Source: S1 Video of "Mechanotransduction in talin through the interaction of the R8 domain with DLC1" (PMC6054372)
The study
The authors ask how force-induced unfolding of one domain of talin, R8, affects cell mechanics. Talin links integrins to actin in focal adhesions. They engineered a talin with two added cysteines (Q1459C and S1583C), designed to form a disulphide bridge that clamps R8 shut, and expressed it or wild-type (WT) talin in mouse embryonic fibroblasts lacking talin 1 and 2.

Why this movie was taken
It is part of the migration assay. Cells are sparse on fibronectin-coated plastic, imaged in transmitted light (grey; no fluorescence shown). Four panels: top, no diamide; bottom, 50 µM diamide, an oxidant added 15 min before imaging to favour disulphide bonds; left, WT talin; right, R8 mutant. Coloured lines are tracks of individual cells; colours appear only to tell cells apart. The printed clock runs from 0 to about 11 h 47 min; by that clock, frames are about 7 min apart (methods: images every 2 min). Playback 15 frames per second. Scale bar 100 µm.

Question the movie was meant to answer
How do cells with WT or R8-mutant talin move over about 12 h, with and without diamide?

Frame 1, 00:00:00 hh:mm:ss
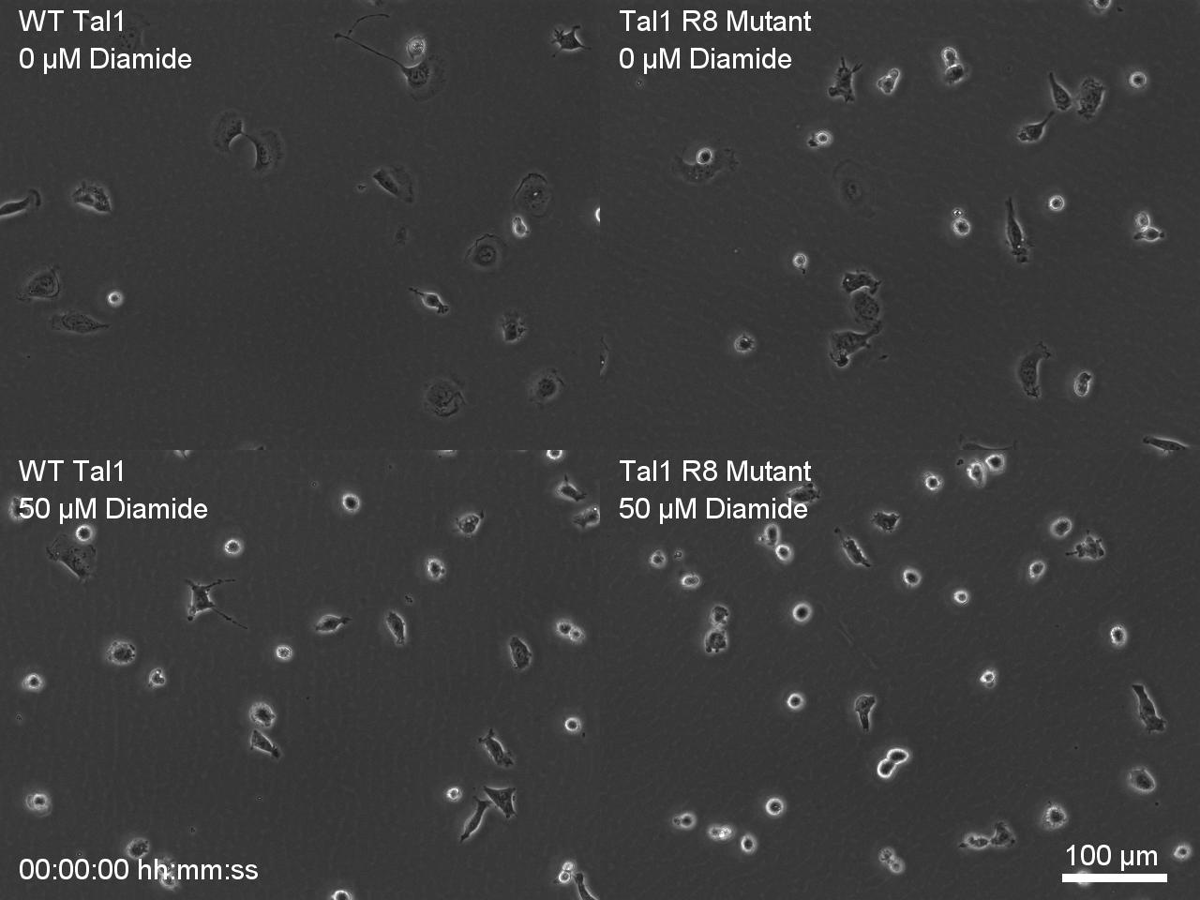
These fibroblasts crawl by gripping fibronectin through integrins, which talin couples to actin. Polymerizing actin pushes the front out, new adhesions anchor it, and myosin pulls the body forward as rear adhesions release. From other work, tension across talin unfolds its helical bundles. R8 holds a vinculin-binding site, though one reported to bind vinculin even without load (PMC8009661), and its folded bundle binds DLC1 (PMC4938799). Unfolding should free the first and disrupt the second. Because these cells lack their own talins, their adhesion depends on the re-expressed protein. The experiment asks whether clamping R8 shut changes migration, with WT plus diamide controlling for the oxidant's other thiol targets.

At the start, cells in all four conditions range from spread to round. Untreated WT cells are mostly flat and phase-dark, several with broad, thin margins and one with a long, thin process, so their talin already supports spreading. Untreated mutant cells include spread and elongated forms alongside compact, phase-bright ones. With diamide, many cells of both genotypes are round and bright, indicating little spreading. Since WT shares this, a general oxidant effect is plausible, but uneven plating or attachment could also contribute. No tracks exist yet, so motility cannot be judged.

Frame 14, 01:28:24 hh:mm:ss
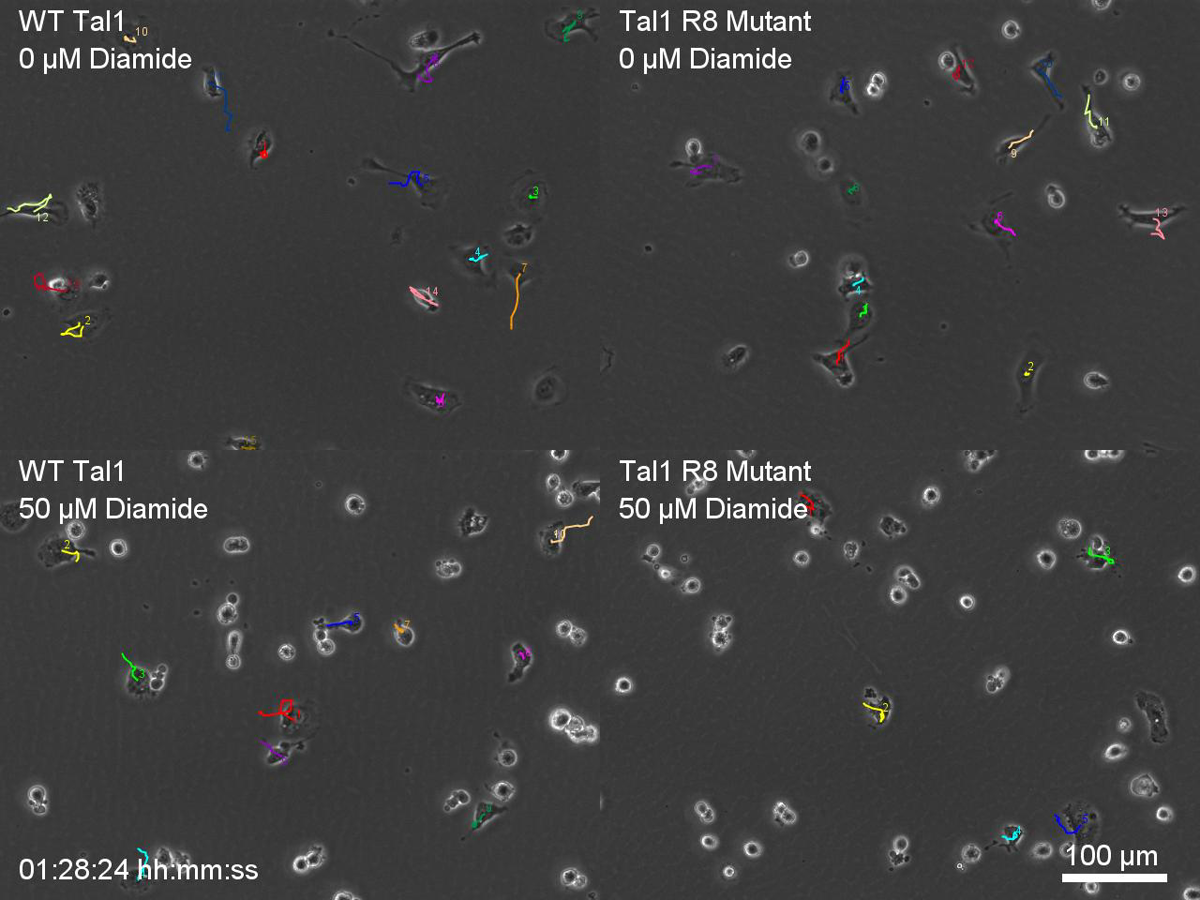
Untreated cells of both genotypes crawl, so the two added cysteines alone do not stop talin from supporting motility. One WT cell travels roughly 60 µm, mostly in the first 40 minutes; of a touching WT pair, one leaves while its neighbour stays nearly in place. Mutant cells also elongate and move, and one compact cell spreads into a polarized shape. Other cells in both groups double back or barely move, probably because protrusions compete or rear adhesions fail to release.

With diamide, round cells still predominate in both genotypes, and some spread cells retract and round up, including an elongated mutant. This supports an oxidant effect on adhesion or the cytoskeleton beyond R8, though plating differences remain possible. Many round cells shift abruptly, probably drifting while loosely attached. Tracked mutant cells make mostly short excursions, one stalling after about half an hour; WT cells go somewhat farther, but too few are tracked to blame the R8 clamp.

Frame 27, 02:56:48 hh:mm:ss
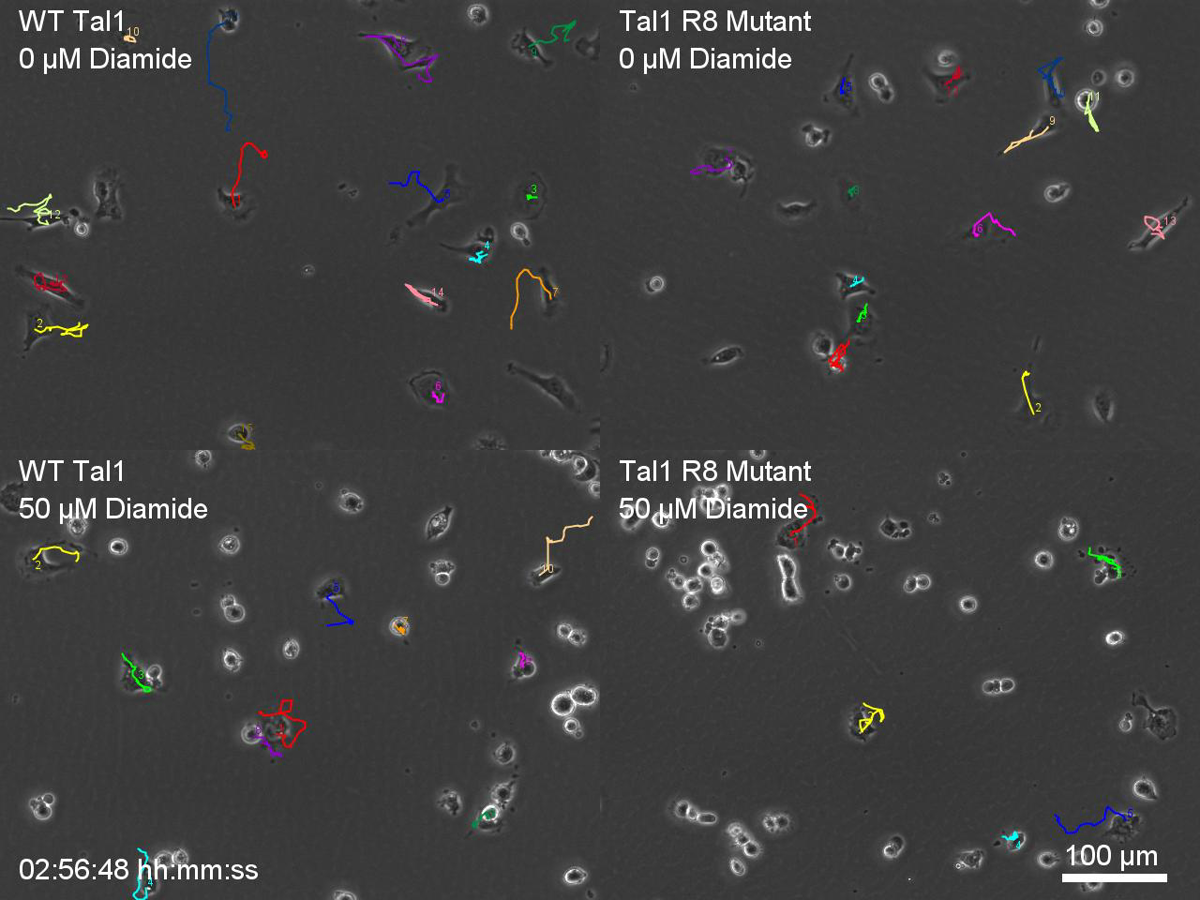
Untreated fibroblasts keep cycling between crawling, pausing and repolarizing, and one mutant divides. It gives up its spread shape, is round by 02:16, and cleaves into two touching round cells at about 02:43. Such rounding fits mitosis: in other cells, mitotic integrins cannot engage actomyosin through talin, which prevents spreading (PMC10104879). A second mutant, elongated until about 02:43, is round by 02:50 and has not cleaved yet. Another long mutant stays put until late, then shortens and advances about 35 µm, consistent with delayed rear release. One WT cell travels roughly another 60 µm along its earlier course, and a neighbour that had barely moved sets off over a similar distance, so a stall need not be permanent. Another turns back sharply, probably as a new front overtakes the old one. A rounded WT cell re-spreads into an elongated form between about 01:56 and 02:16.

With diamide, most cells remain round, and rounded mutant cells gather into a loose cluster, more likely by drifting than crawling. Yet a spread mutant travels about 50 µm, which weakens the earlier impression of only short excursions: some cells still have working adhesions. Whether R8 is actually clamped in that cell cannot be seen.

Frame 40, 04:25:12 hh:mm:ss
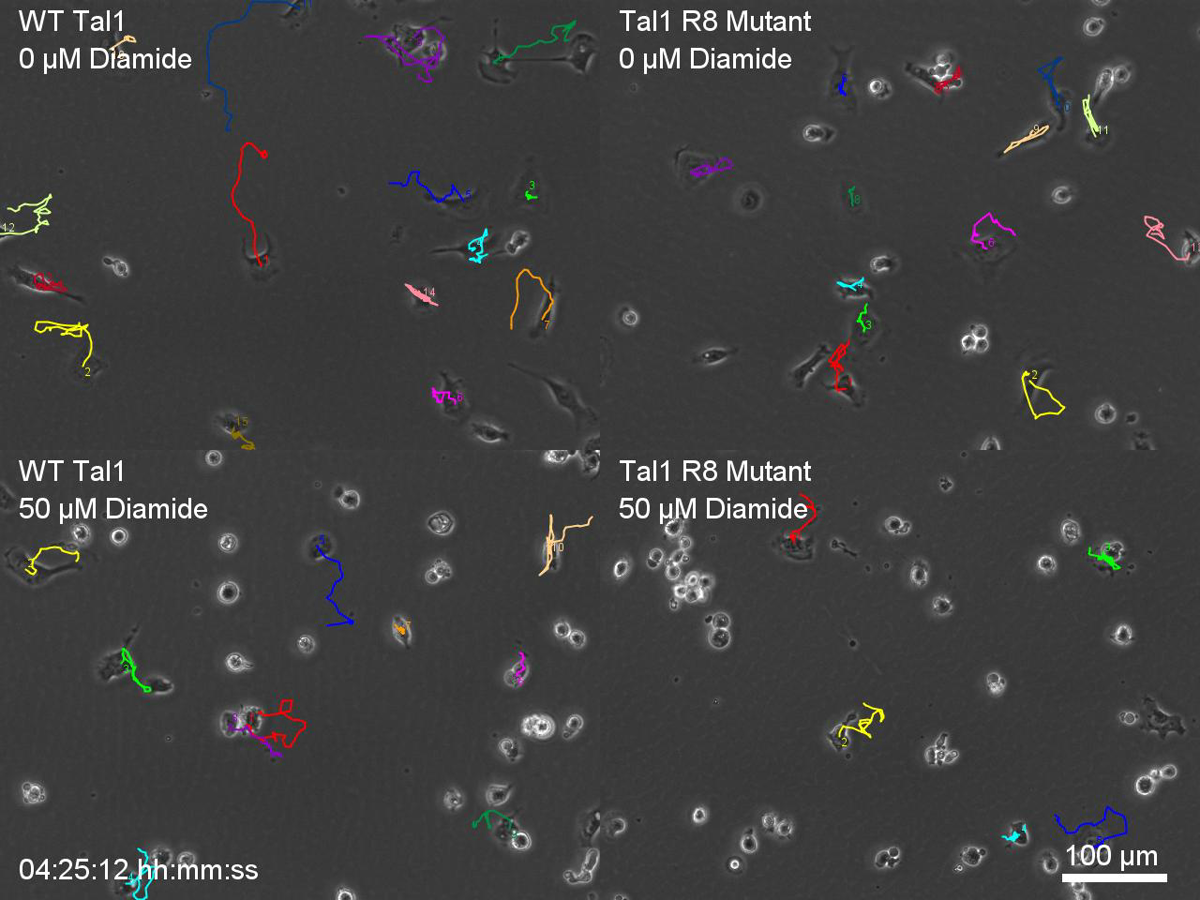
Untreated mutants finish dividing and spread again. The two daughters born at about 02:43 flatten and elongate by about 03:37. The second rounded mutant cleaves between about 03:10 and 03:24, and by 04:05 its daughters have moved apart, one flat and the other compact. Mutant talin thus supports rebuilding adhesion after mitosis. Other mutants travel, though one loops back almost to where it was.

Untreated WT fibroblasts keep moving, and some now persist: one covers roughly another 60 µm on nearly the same course, suggesting a stable front whose adhesions turn over in step with rear release. Another reverses and then turns onto a new path. A third moves away from a neighbour while a long thin process spans the gap, perhaps a tail slow to detach.

With diamide, a rod-like mutant doublet rotates and shifts, then disappears by 03:17, strengthening the case that round cells are loosely attached. Adherent cells still crawl: one WT cell advances about 45 µm, one mutant curves back over roughly 40 µm, and another moves about 25 µm, mostly after 03:58. Two spread WT cells round up, so poor adhesion under diamide is not mutant-specific, though a cell entering mitosis would look the same.

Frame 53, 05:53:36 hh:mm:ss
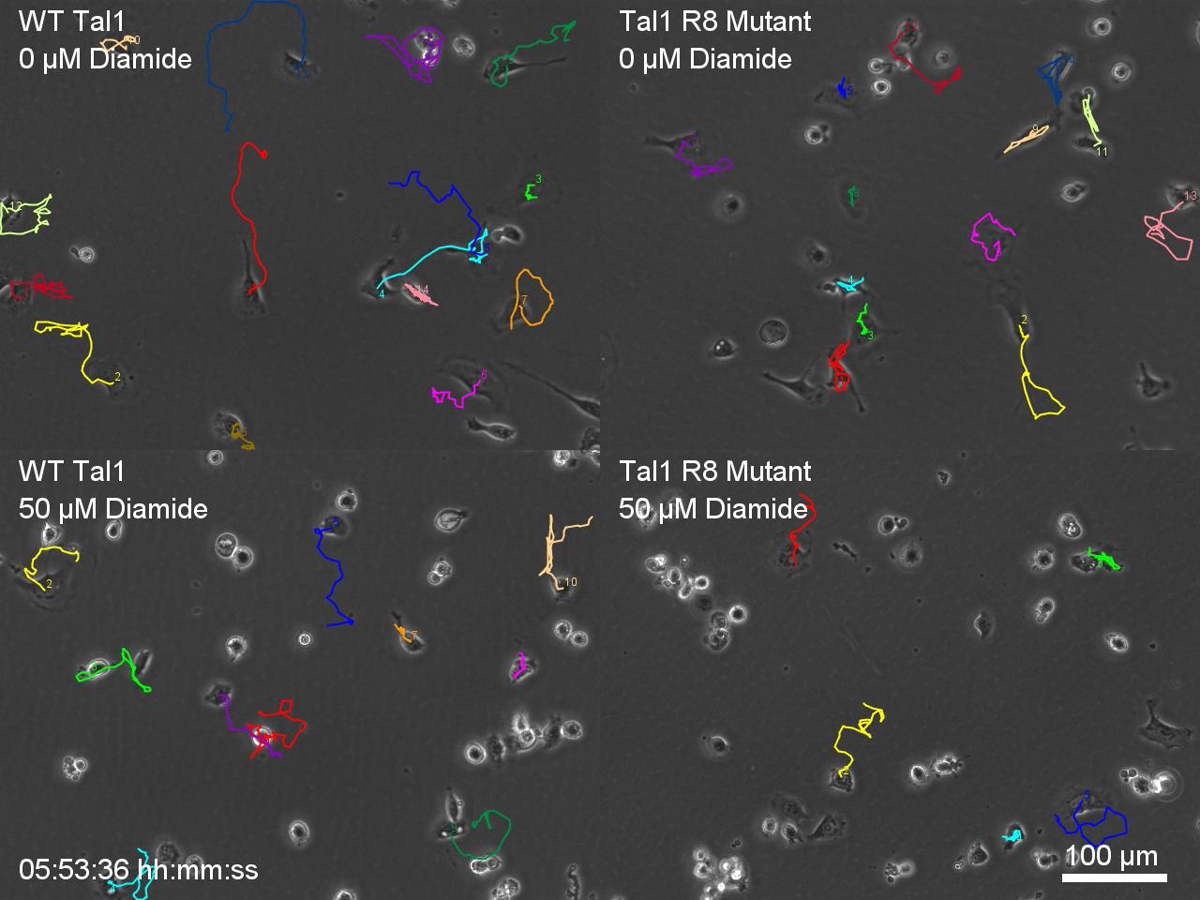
Untreated fibroblasts show how migration can come in bursts. One WT cell that had dithered for hours, with a process already pointing away from a neighbour, sets off after about 04:52 and travels roughly 95 µm. Its elongated body draws in behind the front by 04:59, and it covers about half the distance by 05:12. Sudden rear release along that pre-formed front would explain the start; contact with the WT cell now moving into its old site may have helped trigger it, but that is a guess. Another WT cell rounds by about 05:06 and becomes two-lobed, then two bodies, from 05:40, which fits division. Mutants can travel too: one stretches out and advances about 50 µm, and another covers a comparable distance, so the cysteines alone still permit sustained crawling.

With diamide, round clumps arrive and shift among WT cells within minutes, again indicating loose attachment. Adherent cells keep crawling: one WT cell completes a loop and a mutant moves roughly 35 µm. A group of round mutant cells begins to flatten in place, with several flat and dark by about 05:19. Such late spreading could mean the cells are reducing the oxidant, or simply that they attach slowly.

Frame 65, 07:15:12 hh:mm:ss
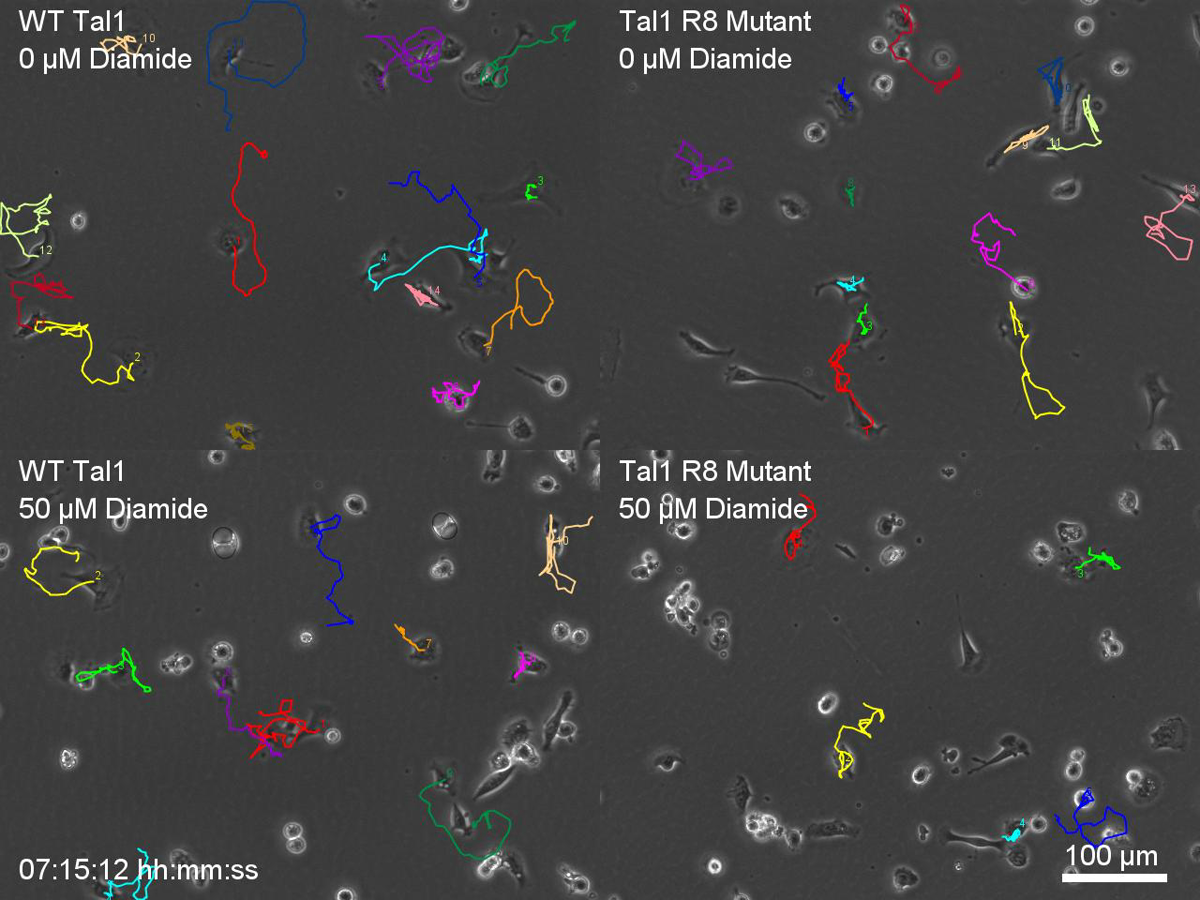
Diamide-treated WT fibroblasts divide. One that had stayed round for more than an hour splits at about 06:00, and its daughters are flat by 06:41; another, round from about 05:53, cleaves at about 06:27, and its daughters flatten by 07:01. Cytokinesis and daughter spreading therefore proceed under this treatment, and not every round treated cell is a failed attachment. A tracked mutant that was broadly spread is round from about 07:01, which could be retraction or entry into mitosis.

More treated cells of both genotypes are also polarizing without a visible division. Among the mutants, part of a rounded group flattens by 06:20, grows a broad front on a long stalk by 06:34, then shortens again by 07:15. A nearby cell, round at 06:34, draws out a long thin process by 07:01. WT cells elongate in a former round clump too. Either fading oxidation or slow attachment still fits, although in HEK cells glutathione recovered within an hour of a tenfold higher dose (PMC2603474).

One untreated WT cell that had persisted for hours turns back and travels roughly 50 µm, as if its front had switched sides. Others round up, two still trailing long processes. An untreated mutant advances about 60 µm, mostly by 06:34; another moves nearly as far and then rounds.

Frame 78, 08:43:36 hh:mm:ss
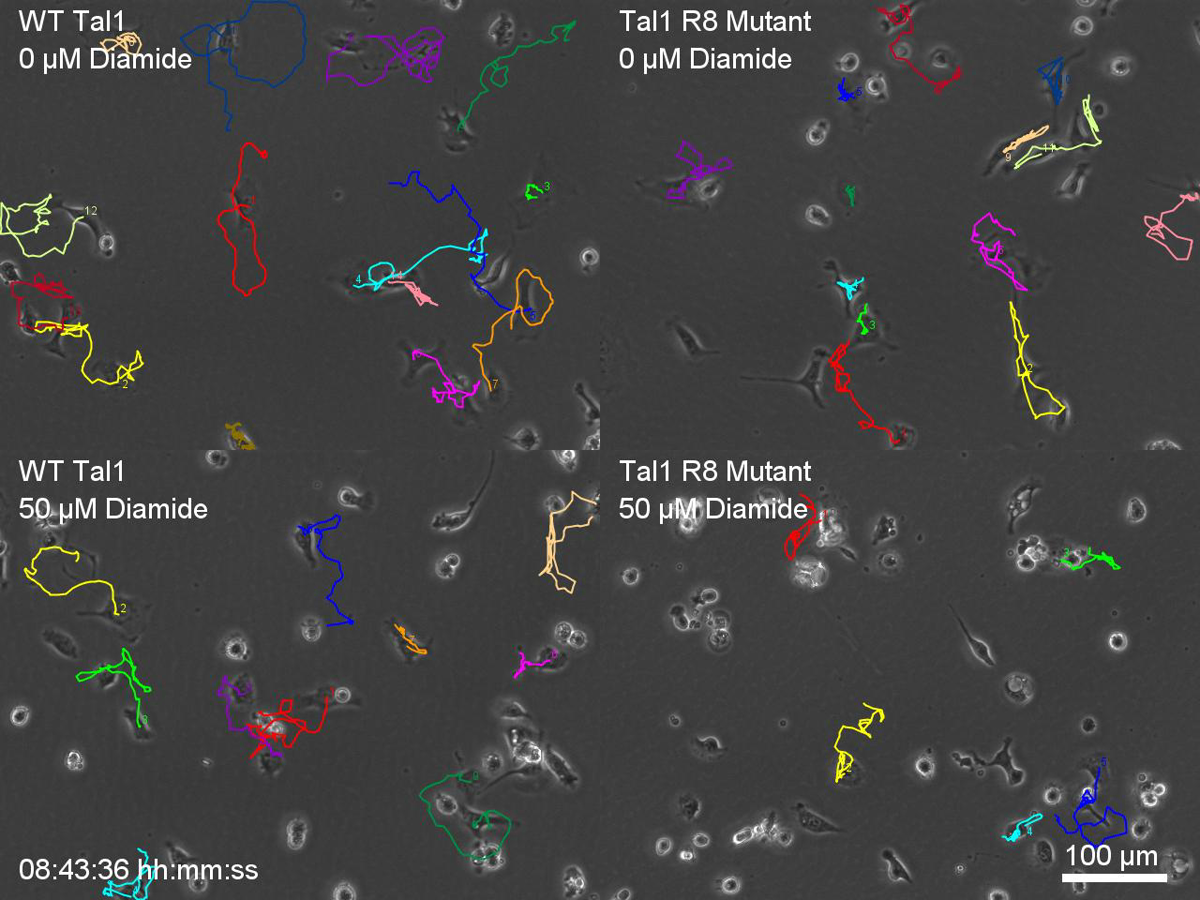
Rounded cells now divide in three of the groups. An untreated WT cell that rounded at about 07:15 cleaves at 07:42, and its daughters spread and walk apart by 08:16; a second, which had drawn in its long process, cleaves at about 07:49. The untreated mutant that had rounded cleaves at 07:56 and its daughters flatten by 08:23. With diamide, the rounded mutant elongates at 07:35 and splits, and its daughters spread in opposite directions from about 07:56. Clamp-competent talin under diamide therefore still allows a cell to release, divide and re-attach, though whether R8 was clamped cannot be seen.

Other diamide-treated mutants polarize without gaining ground. One switches between a tapered and a two-ended spindle almost in place. Another shortens its stalk by 07:42, broadens at one end by 07:56, then has three competing arms by 08:43. Protrusion works in these cells; what they lack is probably one dominant front with coordinated rear release. Tracked mutants move at most about 30 µm, whereas one treated WT cell advances roughly 35 µm and another farther, but few cells are tracked. Round cells also pile up beside a tracked mutant, another sign of loose attachment.

Without diamide, an elongated mutant shifts its body along its own leading process by 07:56, leaving a long tail, and several WT cells cover 40–60 µm.

